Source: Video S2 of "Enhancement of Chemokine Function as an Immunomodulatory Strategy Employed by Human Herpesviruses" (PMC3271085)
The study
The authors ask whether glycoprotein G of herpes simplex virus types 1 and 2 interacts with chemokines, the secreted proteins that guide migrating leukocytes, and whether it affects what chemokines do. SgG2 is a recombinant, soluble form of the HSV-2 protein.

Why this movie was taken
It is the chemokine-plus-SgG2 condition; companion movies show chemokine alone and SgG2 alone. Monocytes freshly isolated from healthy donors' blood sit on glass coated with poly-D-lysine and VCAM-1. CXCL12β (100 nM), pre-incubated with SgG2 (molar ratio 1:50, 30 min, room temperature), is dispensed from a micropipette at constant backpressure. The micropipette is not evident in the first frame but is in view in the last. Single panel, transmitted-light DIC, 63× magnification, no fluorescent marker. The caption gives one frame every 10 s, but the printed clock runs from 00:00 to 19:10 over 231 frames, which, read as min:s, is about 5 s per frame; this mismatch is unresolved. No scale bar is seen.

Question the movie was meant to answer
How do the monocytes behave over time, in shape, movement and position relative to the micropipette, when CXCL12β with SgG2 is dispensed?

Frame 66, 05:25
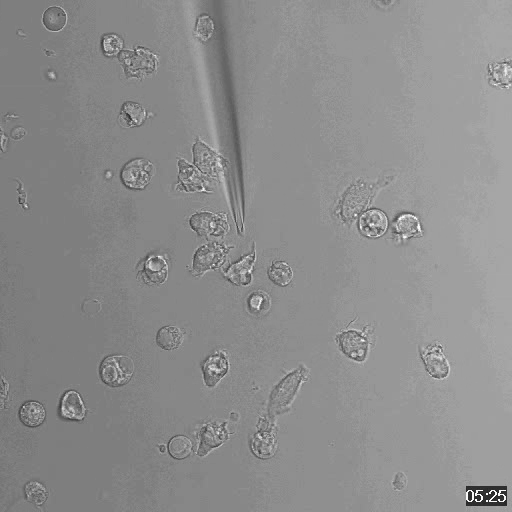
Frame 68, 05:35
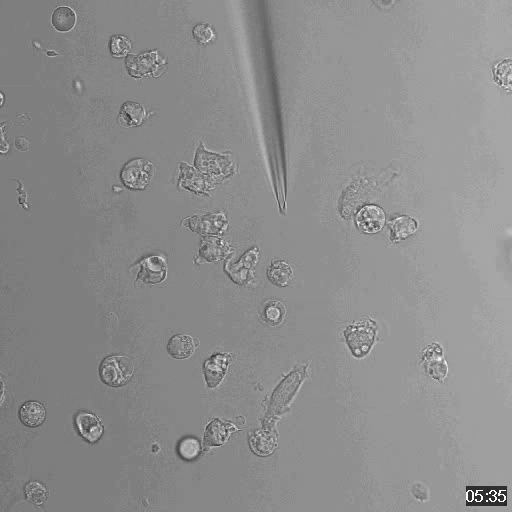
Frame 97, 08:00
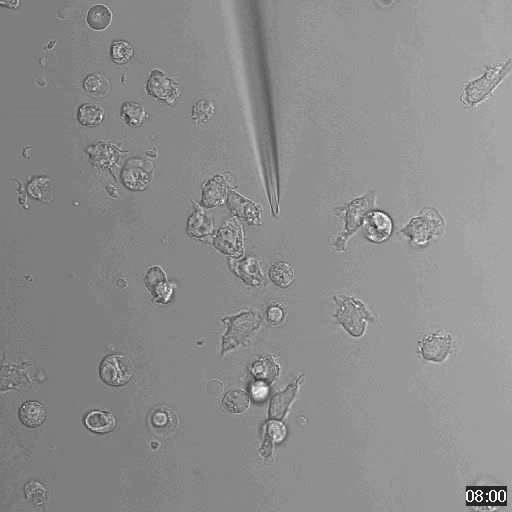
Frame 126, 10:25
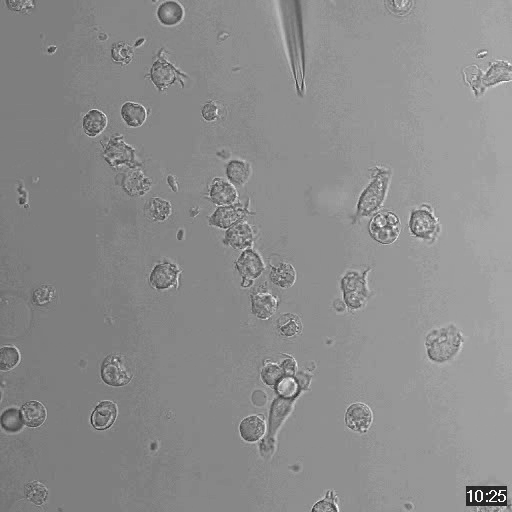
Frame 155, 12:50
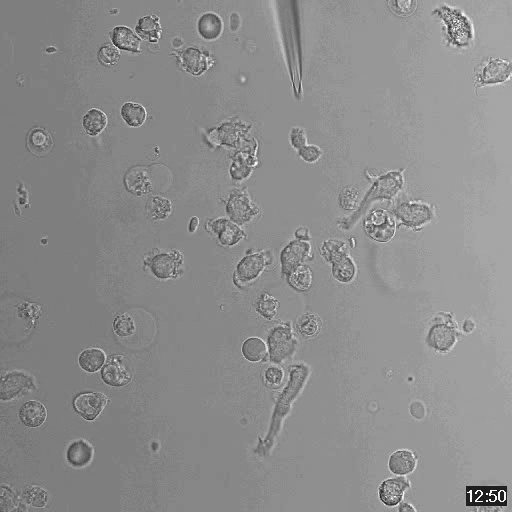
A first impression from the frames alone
A chemotaxing cell converts at the source into a ring of cytoplasm around one large clear compartment. The leader is ruffled and rounded over the tip at 08:45. By 09:15 it is a thin-walled ring or crescent enclosing a large clear space with the tip inside its outline, and it stays intact enough to be carried off on the pipette by 09:55. Nothing in the background predicts this. It could be outflow inflating the cell after the tip breaches or seals to the membrane, a lytic bleb, or a frustrated-phagocytosis or macropinocytic cup closing around the opening. Each implies something different: injury, or an active engulfing response at maximal chemokine. If the cell sealed the tip, delivery to the followers would also have dropped.

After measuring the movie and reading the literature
Pipette contact balloons a clear compartment inside a monocyte
One migrating human monocyte that wrapped itself around the tip of a fluid-emitting glass needle developed a single large clear compartment at the needle's opening within about four frames, stopped swelling and was lifted away still hollow; fluid from the needle is the likely but untested cause, and three other cells that touched a tip did not balloon.

The event is real, in one cell. A ruffling monocyte reaches the pipette opening at frames 102-104 and wraps it by 105-106. From 107 to 110 a smooth-rimmed clear space expands at the opening, from about 195 to 500 px2, then stays level or shrinks slightly to about 445 at 118; this holds when the tracing is varied. The space is far clearer than cytoplasm: lowest texture 3.5-7.8 at 109-118 (7.9 at 109), against 10.4-18 in the other cells at a tip. It is not an optical effect of the tip, and no second cell enters. At 119-120 the pipette lifts the cell away with the space still closed; at 121 the tip is bare.

The printed clock appears to run at half the true time: the Fig 6A frame stamped 10:00 matches frame 61, printed 05:00. Inflation then took about 40 s.

What caused it was not tested and cannot be here: no dye, membrane marker or buffer control exists. The best inference is that outflow inflated a pocket of membrane formed as the cell wrapped the tip. The pipette is a Femtotip II at constant 30 hPa, the space grows at its opening, the surface smooths, and cytoplasm is pushed into a crescent. A breach into cytoplasm is less likely because a sharp rim bounds the fluid, but injury is not excluded. A blister under the cell is unlikely because the space survives detachment. An actively closing cup remains possible.

Several results count against a simple version. Only 1 of 4 tip contacts ballooned: 1 of 2 here, 0 of 2 with chemokine alone, although two of the other cells formed a collar and one was carried off. Those contacts are imperfect comparisons, one being partly sideways and one out of focus. Growth stopped while pressure was nominally constant, and a rough estimate of free outflow would fill the space much faster, so a leaky seal or partly blocked tip has to be assumed. With SgG2 alone no cell touched the tip in 360 frames. Nothing links the event to SgG2, and whether followers lost their signal cannot be told from so few tracks.

The paper does not mention the event, and its track analysis ends before it. The nearest known result is inflation of inner vesicles in lipid vesicles by a flowing pipette (PMC7441142); a needle pressed without penetrating does the same in about half of attempts. What is left as new is a single possible example in a chemotaxing cell. It is best treated as a technical hazard: a cell at the source can be ballooned and removed.

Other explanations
1. Tip breached the plasma membrane and fluid entered cytoplasm (injury), about 22%. For: injection needle; late bleb; cell detaches; blebs and death follow injection (PMC10034491). Against: a sharp rim separates lumen from textured cytoplasm, whereas injected cytosol should mix. Breach of the pocket at some point is not excluded; viability unknown. 
2. Active macropinocytic or phagocytic closure with little help from pressure, about 13%. For: wrapping and ruffles come first; collars round the tip in S2 165-166 and S1 136-140; growth stops by itself. Against: one 25-px chamber nearly as wide as the cell in 4 frames, with ruffles lost. 
3. Fluid blister under the cell or an open ring of lamella, about 6%. Against: the lumen persists off the substrate (119-120), though those frames are defocused. 
4. Lytic or osmotic bleb, about 4%. Against: pale blebs on other cells in the field are external; this lumen lies inside a bright rim at the tip. 
5. Defocused pipette lens effect or a second cell: rejected. The same tip without a cell shows nothing similar (97-101, 121-127) and no second cell enters at 102-110. 
Followers losing signal because the tip was sealed: cannot tell. Only 1-4 moving cells per window. Their approach was lower during occlusion (about -0.6 to -3.4 px per 10 frames, against 4.8-5.0 before), which is the predicted direction, but far too few to count.

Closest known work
Nearest: PMC7441142 (opened in part): a pipette at 20-25 hPa touching a giant lipid vesicle inflates inner vesicles filled with pipette fluid. Same: contact, similar pressure, inward compartment at the opening. Differs: cell-free bilayer, calcium solution, many vesicles. Left as new: one example of what may be the same thing in a living, chemotaxing monocyte that brought itself to the tip. 
PMC4021875 (opened in part): a needle that presses a membrane without breaking it leaves an inner vesicle of needle fluid in about half of attempts. Differs: lipid vesicles, needle pushed by hand. 
PMC10034491 (opened in part): pressure microinjection causes blebs and death. Differs: deliberate penetration, blebs. 
PMC13117700 (opened in part): macrophages extend along and engulf opsonised glass microneedles. Differs: opsonised; no outflow or lumen in the passages read. 
PMC5897098 (search summary only, not opened): unsealed frustrated phagosomes on long hyphae.

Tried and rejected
Whole-cell area by texture threshold merged neighbours and pipette and was discarded, so a gain in whole-cell size was not measured. Follower approach speed had too few tracks. Lens effect and second cell rejected. A cell carried off at frames 17-21 sat on the shaft above the opening and is not counted as a tip contact. Brief thin-process touches at 48 and 65 produced no lumen and are not counted. Searches for leukocytes engulfing a chemoattractant pipette, or vacuoles inflated by a jet, found no direct precedent in the open literature searched.

